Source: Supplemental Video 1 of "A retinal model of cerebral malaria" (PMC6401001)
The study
The authors infect adult male C57BL/6J mice intravenously with one million Plasmodium berghei ANKA malaria parasites carrying GFP, and examine the retina over the following days with non-invasive imaging in the living animal and with histology.

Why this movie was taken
It is part of the basic description of what can be seen in the eye of an infected, anaesthetised mouse, here 3 days after infection, before neurological signs. It was recorded by scanning laser ophthalmoscopy in autofluorescence mode (488 nm), in greyscale; GFP from the parasites should appear bright. In uninfected animals this mode shows a grey fundus with the retinal vessels lying over it as dark lines. There is one view, of roughly 30° at most; sizes cannot be measured precisely in the mouse eye, and no scale or frame interval is given. The same recording is played twice: first as it is, then with a red circle added by the authors to mark a region of interest, the area outside it being shaded differently.

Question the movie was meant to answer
Can GFP-labelled parasites be detected in the retina of a living mouse, and if so, where are they and how do they behave over time?

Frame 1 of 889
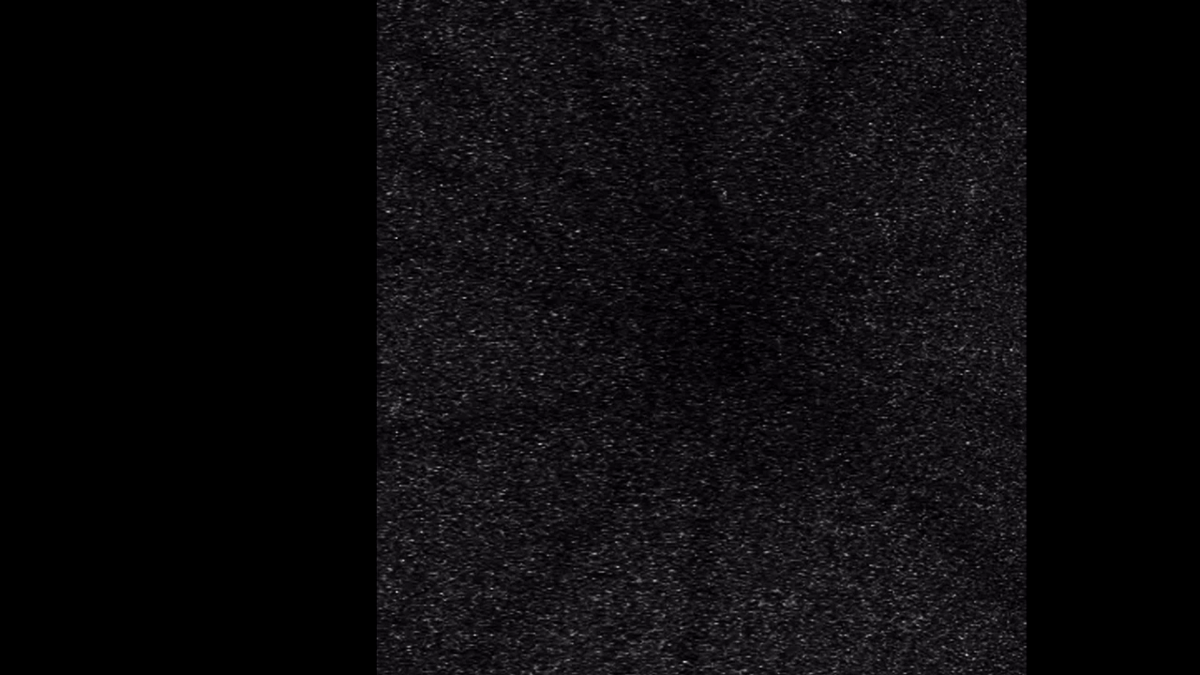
The mouse retina is fed by arteries that fan out from the optic disc, pass blood through layered capillary beds and return it through veins, with tight endothelial junctions forming a blood-retina barrier much like that of the brain. At 488 nm, weak autofluorescence, largely from the retinal pigment epithelium in other work, lights the fundus from behind, and haemoglobin absorbs that light, so vessels appear as dark lines. *P. berghei* lives inside red cells, multiplying over roughly 24 hours before bursting out to invade new ones. A GFP-expressing parasite should therefore be a bright point inside the dark circulation. Its behaviour is the test: a freely flowing infected cell should flash past, one held on endothelium should stay put, and signal outside a vessel would suggest a phagocyte or leakage.

At day 3, neurological signs have not begun and parasites are probably still a minority of red cells. Here the fundus emits very little light: a darker central area, probably the optic disc, and faint dark bands running from it, probably large vessels, barely emerge from detector noise. The scattered specks fill the whole field without following vessels, so none can be called a parasite. This frame shows neither presence nor absence of infection in the retina.

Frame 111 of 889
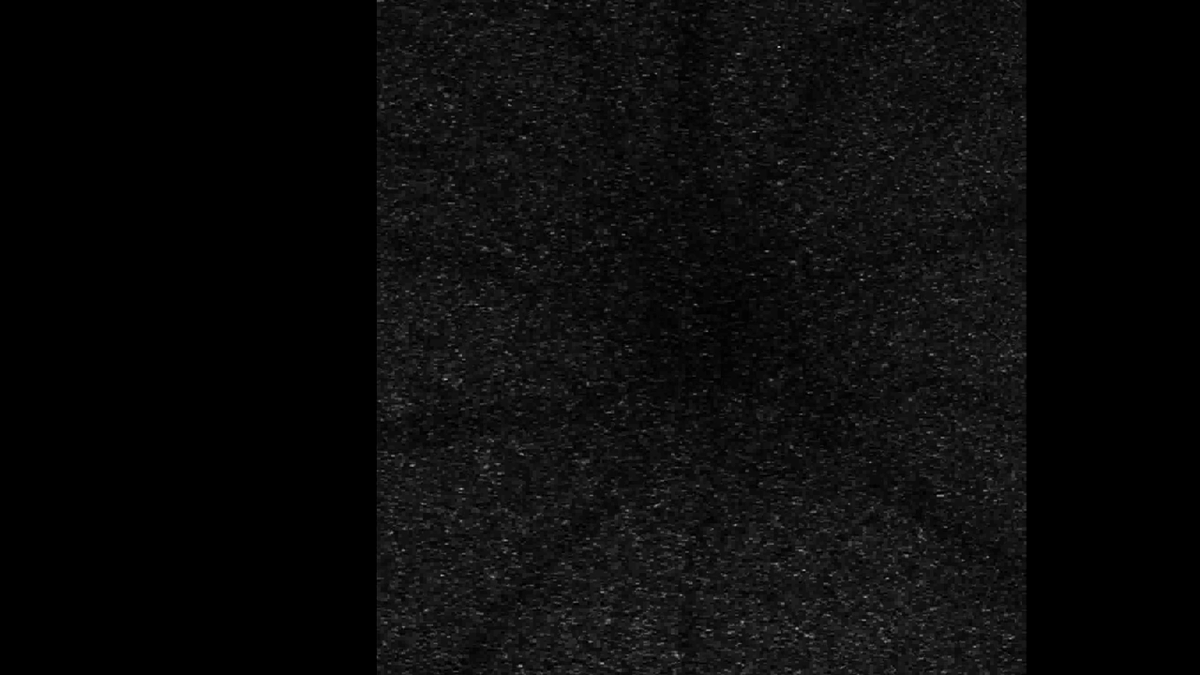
The retinal circulation has probably just carried a GFP-bearing object through one of the vessels radiating from the optic disc. In a single scan, held from frame 89 to 107, a thin, slightly curved line of light runs along the vessel below the disc for about a third of the height of the view. It is absent from the scans before and after, where that vessel is again a faint dark line. The laser builds each image line by line, so a small bright cell carried along with the scan's sweep would be caught on many lines and drawn into a streak. The streak is about a quarter as wide as the dark blood column, as suits something small inside it. Blood in the main retinal vessels of healthy mice averages about 11-15 mm/s (PMC6516827), so a moving cell would probably be gone by the next scan.

An infected red cell, or a few in close succession, is the simplest source, though a circulating phagocyte carrying parasite material would look similar. The direction of flow cannot be read without knowing which way the scan sweeps.

Nothing stays behind on this vessel. Elsewhere, one compact bright focus beside another vessel and two flanking a vessel above the disc keep their places from scan to scan. They lie next to blood columns, not in them. Aged uninfected mice show fixed autofluorescent spots from lipofuscin-filled macrophages (PMC3562441), so these foci are not good evidence of sequestration, although a phagocyte holding GFP is not excluded.

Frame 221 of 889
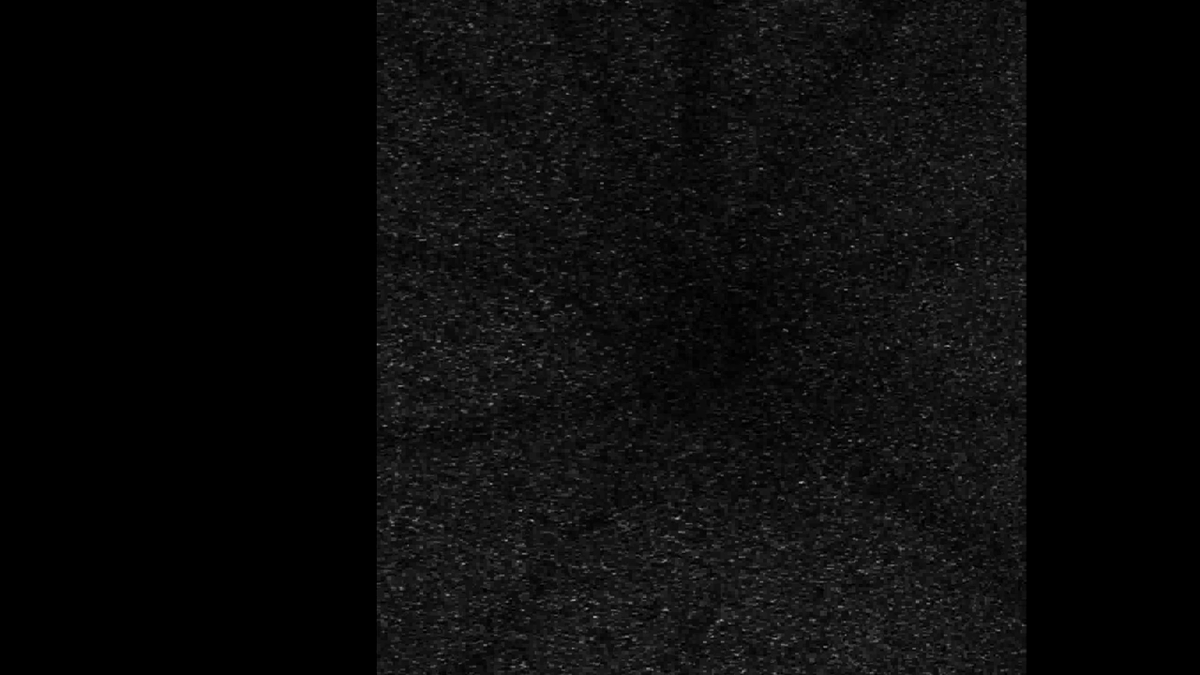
The vessel below the optic disc has probably carried another, fainter GFP-bearing object, farther from the disc than the streak near frame 93. In the scan held from frame 131 to 153, a short bright mark, about a sixth as long as that streak, lies along one edge of the dark blood column, and it is gone in the next scan. It is weak, but it stands above the chance alignments of specks elsewhere and follows the vessel, so a second passing cell is more likely than noise. No other streak appears through frame 221. Detectable bright cells are therefore occasional, which fits infected cells still being a small minority at day 3, although each image samples the blood only briefly and passages between scans would be missed.

A parasitised cell held on endothelium should glow at the same place within a vessel from scan to scan, and none is apparent. The standing foci are still in place, but beside vessels and not in the blood columns. The vessels also stay darker than the fundus, so any GFP released into plasma by bursting red cells is too dilute to offset haemoglobin's absorption, and no spreading haze suggests leakage. Dim single parasites in the capillary beds could still be hidden beneath the noise.

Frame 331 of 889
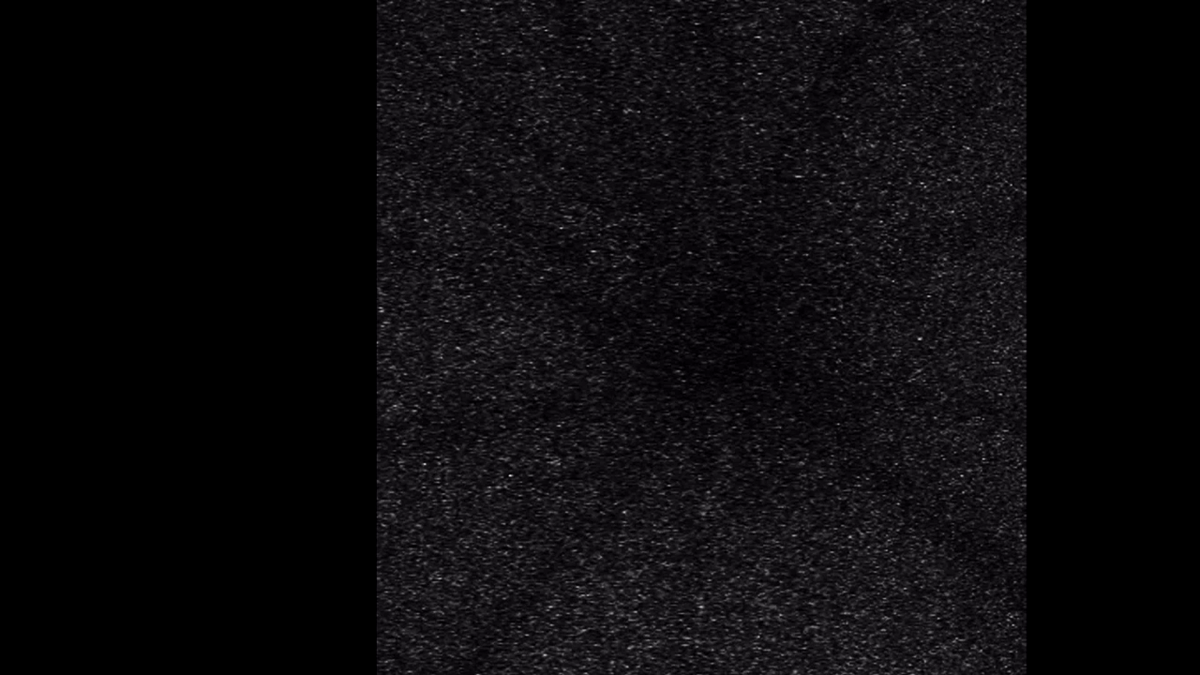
The same vessel below the optic disc has probably carried another GFP-bearing object, the clearest since the streak near frame 93. In the scan held from frame 241 to 263 a short, slightly curved streak lies along it, absent from the scans before and after. It is about 30% as long as the first streak and nearly as bright. Recurrence along one vessel makes chance noise less likely and suits occasional infected cells carried past in flowing blood. A cell bound to endothelium should have kept glowing in place.

Why this vessel is favoured is unclear. Its dark band is among the narrower ones around the disc, so greater flow is not an obvious reason. It runs across the scan lines, so a cell moving with the sweep would be drawn out along it, whereas one in a vessel lying parallel to the lines might be caught on only one or two. The streak's length depends on how closely the cell's speed matches the sweep, so a different speed could explain the shorter mark. A brief reflection from the vessel wall is an alternative, though autofluorescence mode should block most reflected light. By frame 331 no streak or bright spot remains on this vessel. The change in grain from about frame 309 is probably a video change, not altered fundus fluorescence.

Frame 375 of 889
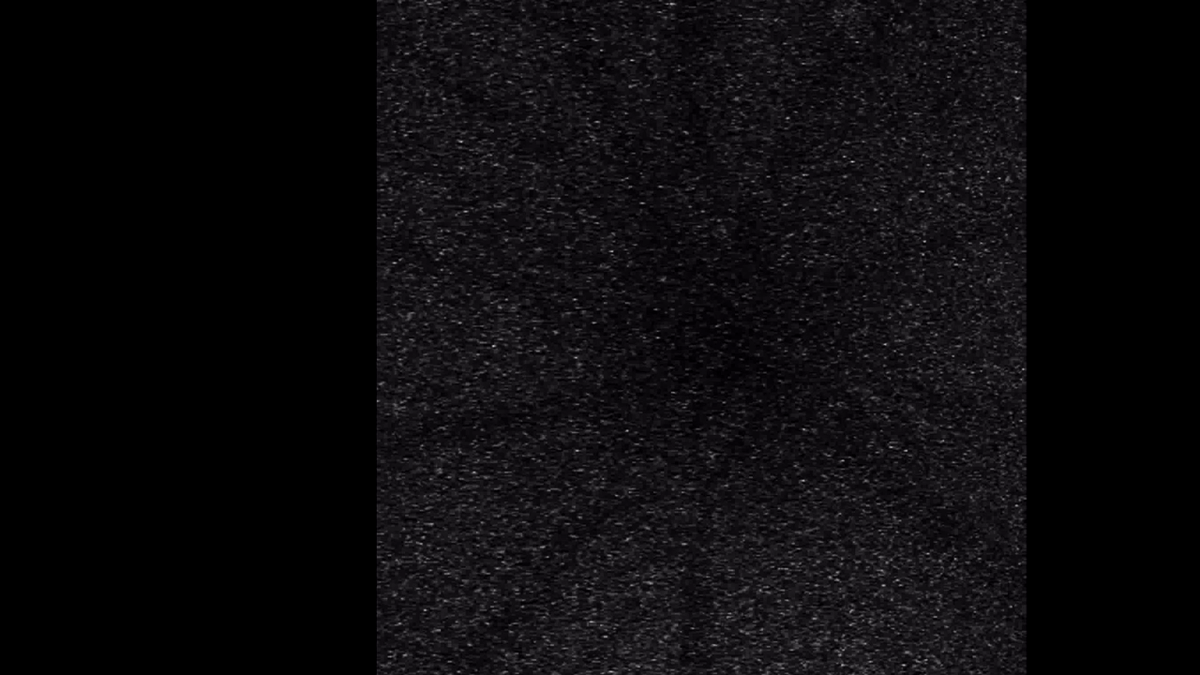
The retinal circulation has probably carried a GFP-bearing object through a second vessel. In one scan, held from frame 351 to 369, a short oblique row of bright dashes appears well away from the optic disc and is absent from the scans before and after. The dashes lie on the dark band of another vessel, run close to its direction and are as narrow as the earlier streaks, so a small cell caught on successive scan lines as it moves along the blood column explains them better than chance noise. A single scan cannot prove it.

The compact bright cluster beside a different vessel in the same scan is not a passing cell. It is one of the standing foci: it has glowed at that place since the opening scan, only more weakly, and is still there in the scan shown at frame 375. It lies beside the blood column and not within it. A resident autofluorescent cell, such as a macrophage, or a fixed deposit fits well. A cell that has taken up GFP is possible, but one recording without an uninfected control cannot decide.

One retinal scan fills about 20 video frames, so passage cannot be timed more finely than one scan. By frame 375 the vessels are again dark bands, with no haze to suggest leakage and no fixed bright point within a blood column.

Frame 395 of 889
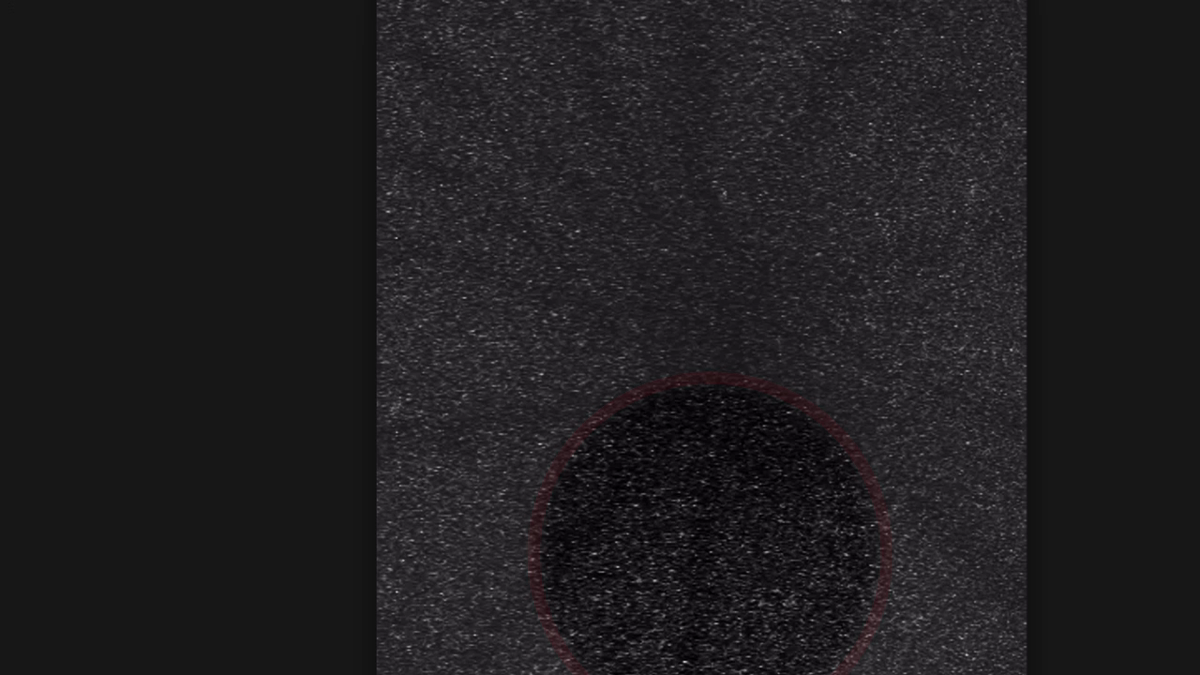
The retina shows no new biological event here: the authors have begun replaying the same recording with their region marked. The paler tissue outside the circle comes from their shading, so it does not mean GFP has leaked or that fundus autofluorescence has risen.

The circle takes in the retina just below the optic disc, including the vessel where I saw the streaks near frames 93 and 258 and the fainter mark near frame 140. The authors therefore place their GFP-bearing cells in that vessel's circulation, although their choice does not rule out a reflection from the vessel wall. The dashes near frame 353 and the standing foci lie well outside it, so the authors do not highlight them, which neither confirms nor excludes that the dashes were a passing cell.

At this moment the marked retina holds only scattered noise, with no streak or spot along the vessel, so nothing yet suggests a parasitised cell held on endothelium. Any streak from here on should be an earlier passage shown again, and should not be counted as further traffic.

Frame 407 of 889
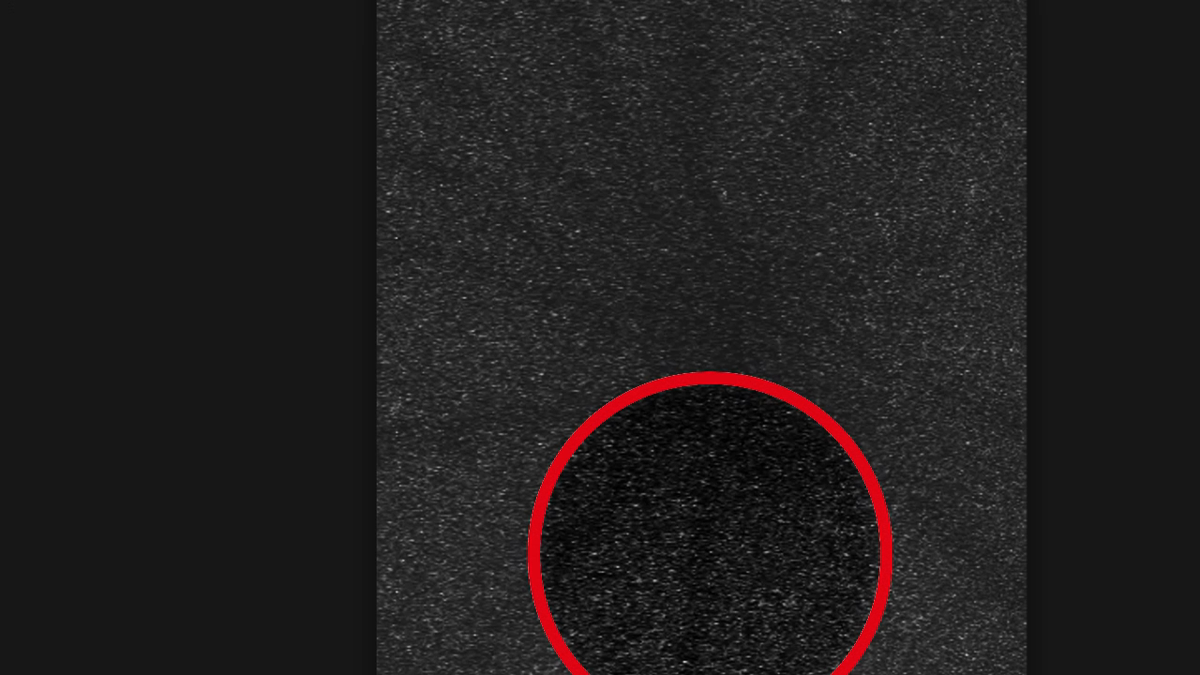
The retina shows no biological change here, because this is still the opening scan of the replay, lasting from frame 395 to 413 just as it first lasted from frame 1 to 19. The same specks stay in the same places inside and outside the authors' circle as it fades in, since one scan fills about 20 video frames. Their persistence is therefore not evidence of parasitised red cells held on endothelium, and nothing can be said here about blood flow beyond that one sampled moment.

Within the circle, the vessel below the optic disc remains a faint dark band, as expected where haemoglobin absorbs the weak fundus light, with no GFP-bright object along it in this scan. The slight dimming accompanies the circle's fade-in and is not a loss of fluorescence. Whether cells are carried past or held can be judged again only as the scans advance.

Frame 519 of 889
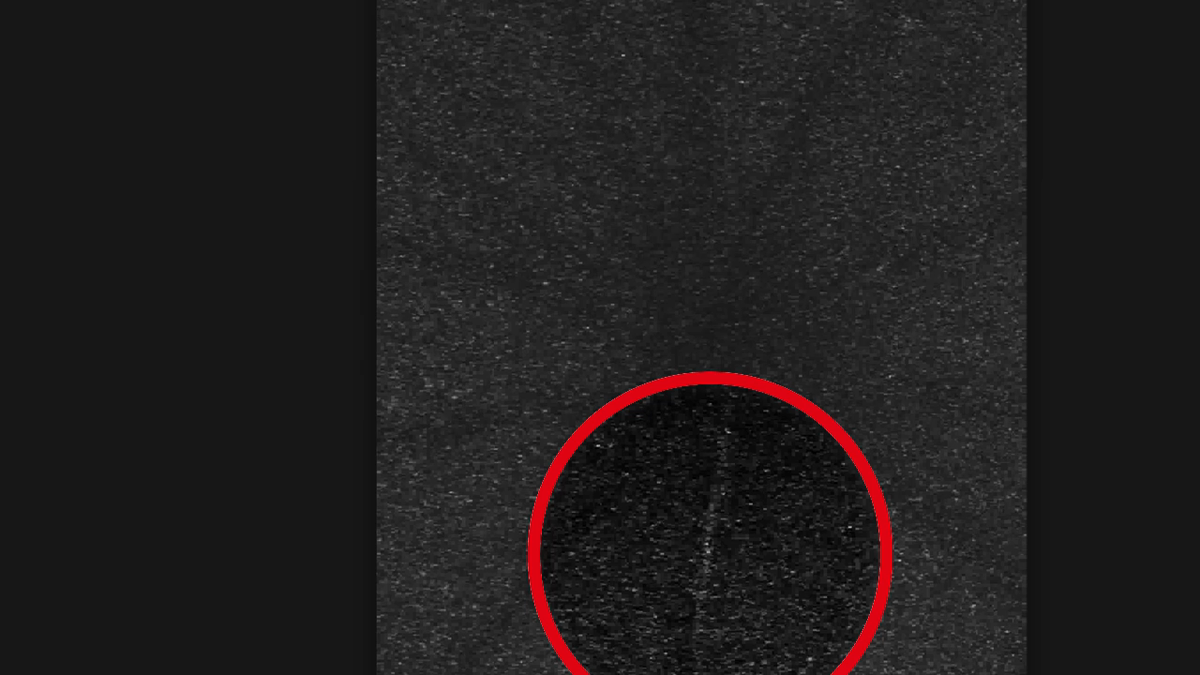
The vessel below the optic disc again carries a GFP-bright streak, which is the passage first seen near frame 93 shown again, so it adds no further parasite traffic. The scans advance without a streak through frame 479, and the long, slightly curved line appears with the next one. Its persistence to frame 519 does not mean that a parasitised cell has stuck to endothelium: the surrounding specks also stay fixed for longer than one scan's usual 20 or so frames, so the authors have paused here.

The streak runs along the vessel's course and is much narrower than its dark band, which fits an infected red cell inside the blood column. It lies toward one side of that band, so the cell may have travelled off the vessel's centre, although small eye movements during the scan limit this reading. It is uneven, brightest partway along, so one cell drawn out by the scan or a few in succession could both produce it. No GFP haze spreads from the vessel to suggest leakage.

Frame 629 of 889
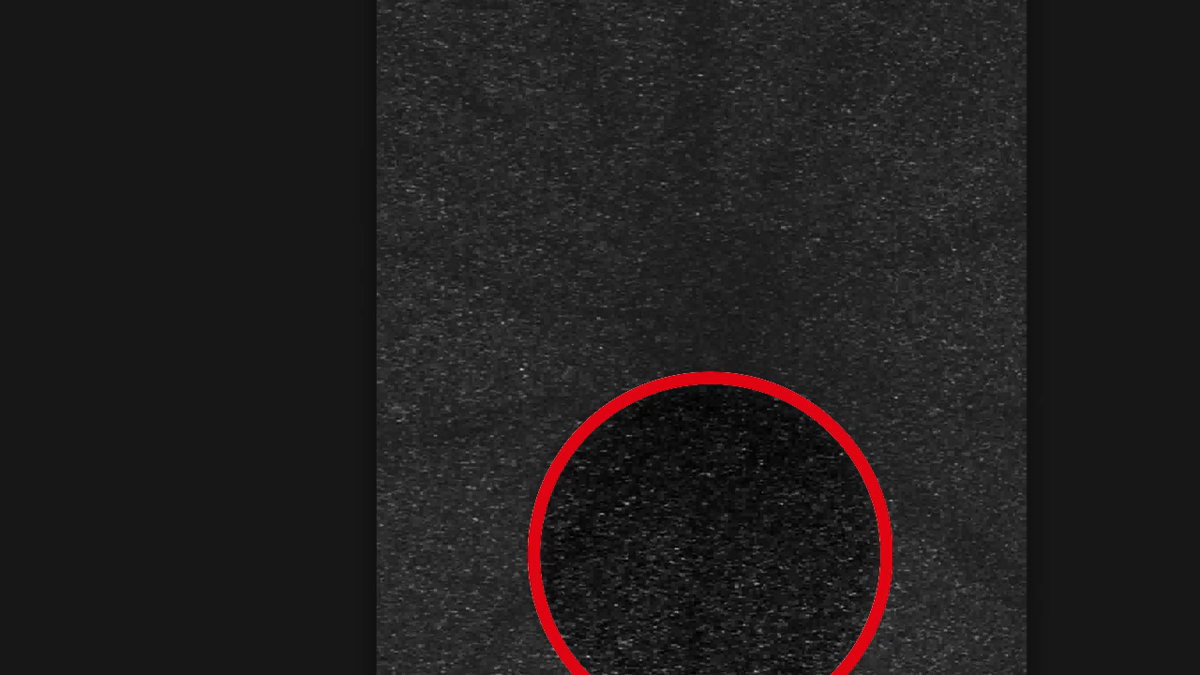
The vessel below the optic disc clears its GFP-bright streak as soon as live scanning resumes, which again suggests an object carried away by flowing blood rather than held on endothelium. Through frame 556 the streak and the specks around it keep the same pattern, so the paused scan explains its long stay. By frame 574 the specks have reshuffled and the streak is gone along its whole visible length. A parasitised red cell stuck to the wall should have left a fixed bright point there, and none remains.

From frame 581 to 603 a short, faint bright mark lies farther from the disc along the same vessel, and it is gone in the next scan. It is the mark first seen at frames 131-153 shown again, so it is one probable passage, not two. It hugs the opposite side of the blood column from the long streak, so if both are cells, they followed different paths within the vessel. The authors do not pause on it. By frame 629 the marked retina holds only scattered specks, with no haze along the vessel's course. Detectable GFP-bearing cells therefore still look sparse, although dim ones in capillaries could be missed.

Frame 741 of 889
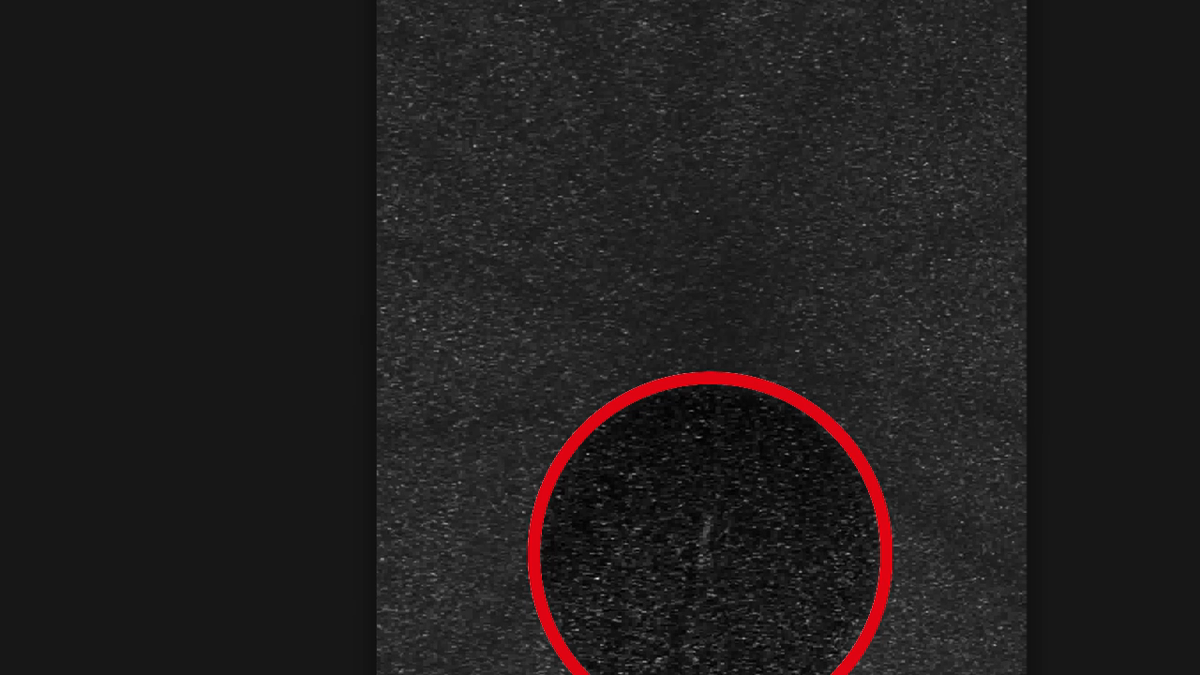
The vessel below the optic disc again shows a short GFP-bright streak, almost certainly the passage near frame 258 replayed, so it adds no new parasite traffic. The vessel has no streak through frame 685, and the mark is present by frame 704. It then stays until frame 741 with the surrounding specks unchanged, so the scan is probably paused and a parasitised cell has not been shown to stick.

The streak lies in line with the dark blood column farther from the disc, as expected for a bright cell carried within it. It is shorter than the first streak. Blood speed varies with the heartbeat and across the vessel's width, and either could change how far the scan draws a cell out; a dimmer cell, or one briefly in focus, would also fit. The authors' apparent pauses on these two scans suggest they count two passages. Neither streak distinguishes an infected red cell from a circulating phagocyte.

